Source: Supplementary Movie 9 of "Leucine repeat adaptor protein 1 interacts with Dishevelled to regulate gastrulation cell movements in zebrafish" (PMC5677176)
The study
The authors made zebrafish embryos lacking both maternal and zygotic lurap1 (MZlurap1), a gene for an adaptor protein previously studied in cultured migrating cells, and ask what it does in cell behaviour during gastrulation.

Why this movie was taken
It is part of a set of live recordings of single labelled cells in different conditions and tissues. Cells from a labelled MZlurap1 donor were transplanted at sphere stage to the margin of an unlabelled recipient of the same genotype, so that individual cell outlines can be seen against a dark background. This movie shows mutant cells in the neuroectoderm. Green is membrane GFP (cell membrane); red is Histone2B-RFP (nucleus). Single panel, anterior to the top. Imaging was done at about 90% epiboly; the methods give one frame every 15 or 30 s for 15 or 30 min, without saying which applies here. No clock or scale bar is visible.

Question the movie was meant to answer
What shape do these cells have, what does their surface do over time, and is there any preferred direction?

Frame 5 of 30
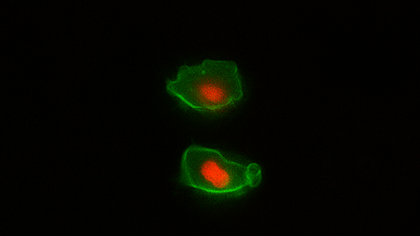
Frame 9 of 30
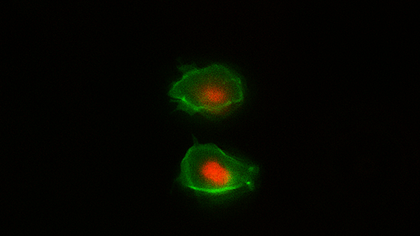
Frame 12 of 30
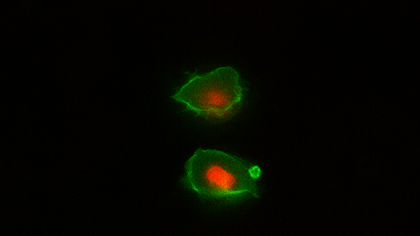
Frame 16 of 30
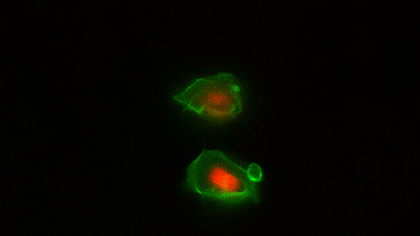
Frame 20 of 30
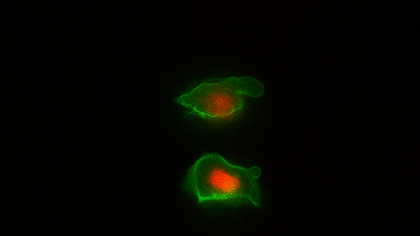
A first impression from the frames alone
New blebs rise from or around the crumpled remnant of the previous one. Seen: the posterior cell's dense knob at frame 3 reopens as a multi-lobed bleb at 4-5 with a membrane line inside it. The knob at 13 sits inside a faint new dome at 14, and the bleb at 15 keeps a GFP-dense patch on one side. A faint ring also surrounds the knob at 18 before the bleb of 19-21. Established: a retracting bleb normally rebuilds a contractile cortex under its membrane. Inference: the retracted region may remain poorly attached at its edge and seed the next bleb, a local memory. Frames 10 and 27 show that a visible remnant is not required.

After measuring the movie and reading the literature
Some blebs start before the last one vanishes
In one mutant zebrafish gastrula cell, surface bubbles recur on one side, and in two of five cases the new bubble clearly appeared while the crumpled remains of the last were still visible, but a wider test did not show that remains mark where new bubbles start.

The test most relevant to the claim did not support it. If crumpled bleb remains start new blebs, growth should favour remnant-bright parts of the outline. It did not, in either cell, at either threshold (5-8 events each, p 0.22-0.88). The test is weak: it missed the two clearest onsets and included some growth that is not blebbing. It narrows the claim rather than refuting it.

What is seen is more limited. In the posterior cell, five new blebs start in the same area. In two of five, the new bleb plainly appears with the old remnant: a knob opens into lobes between 3 and 5, and a faint dome stands beside a shrunken knob at 14. The dome is not the knob's blur, since the brighter knob one frame earlier has less signal at the same distances upward. Two of five are dim or partial: a faint knob at 8-9, and a side lobe at 18 rather than the ring described. In one of five, bleb 27, no dense knob was present for three frames. Retraction after frame 21 left hardly any dense knob. The bright patch at 15 is not shown to be the old knob. In the anterior cell, the two-lobed bleb is real but no dense knob precedes it.

The simplest reading is a favoured blebbing side with overlapping cycles. Growth is strongly clustered by direction in the anterior cell (p below 0.001), but in the posterior cell only at one of two thresholds (p=0.24 and 0.035). The posterior site also shifted about 19 pixels relative to the nucleus while staying nearly still in the image. I therefore withdraw 'same corner' as a measured statement; the surroundings, unlabelled here, could set the site.

Cause is untested. Frames are 15 or 30 s apart in widefield, and no cortex protein was imaged. Fast 3D imaging and ablation of the remnant would be needed.

Five other movies showed no comparable blebs in sampled frames, without a wild-type neuroectoderm control, so I make no claim about lurap1.

The paper reports 'random' blebs. Figures 3, 4 and 5 and all supplementary legends show no bleb analysis. The nearest opened work, PMC4632591, already treats wrinkling and cyclical blebbing. What is left is two suggestive onsets in one cell.

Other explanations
1. Remnant's edge seeds the next detachment, about 10%. For: 2 of 5 onsets. Against: 1 of 5 lacks a dense knob, and growth does not favour remnant-bright outline (weak test). The needed tests, 1-2 s 3D imaging with cortex markers and remnant ablation, cannot be run here.
2. Projection: separate blebs at different heights overlap in widefield, about 15% as the whole story. For: epifluorescence, defocused rims at 9, 14, 27. Against: tight overlap at 3-4 and 13-14. No z-data.
3. Membrane stored in the knob is the main supply: not supported at 19-21, where box GFP was 16,520 before rising to 35,718. Focus and cytoplasm limit this.
4. Bright patch at 15 is membrane folded at an expanding bleb's base (as in PMC13213987). Unresolved.
5. Regular pressure cycle: p=0.07 against an AR(1) null, not established.

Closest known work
Nearest opened: PMC4632591, a model of bleb retraction with membrane wrinkling, re-pressurisation and cyclical blebbing. Same: crumpling and repetition. Left as new: only two images of a new dome coexisting with a shrunken knob in a gastrula cell.
PMC2994655: membrane-to-cortex attachment in blebbing zebrafish gastrula cells; passages read do not treat site reuse.
PMC3989058: review; cortex retracts blebs, sites linked to attachment or myosin, local unfolding assumed to feed expansion.
PMC9037949: Dictyostelium blebs nucleate at pre-existing cortex gaps with myosin clusters; these blebs stabilise.
PMC5532237: geometry predicts bleb sites, favouring concave regions.
PMC13213987: invaginations at the bleb base during expansion.
PMC7817837, PMC6375592: searched by keyword, no relevant passage.
Recalled, not tested: circus movements and blebs arising on retracting blebs in classic work.

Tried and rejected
Remnant-guided growth as a general rule: not supported, p 0.22-0.88, weak test. Knob blur as the cause of the dome at 14: rejected. Patch at 15 as the unchanged knob: not shown, 8 px apart. Stored membrane as main source at 19-21: not supported. Regular period: p=0.07. One fixed cell corner: weakened by the 19 px shift relative to the nucleus and threshold-dependent clustering; the radial-change measure also found a second active sector at -40 to -30 degrees, which may be the drifting site itself. First crop cut off the site; redone. Ten searches found no exact precedent, but classic blebbing papers were not returned.

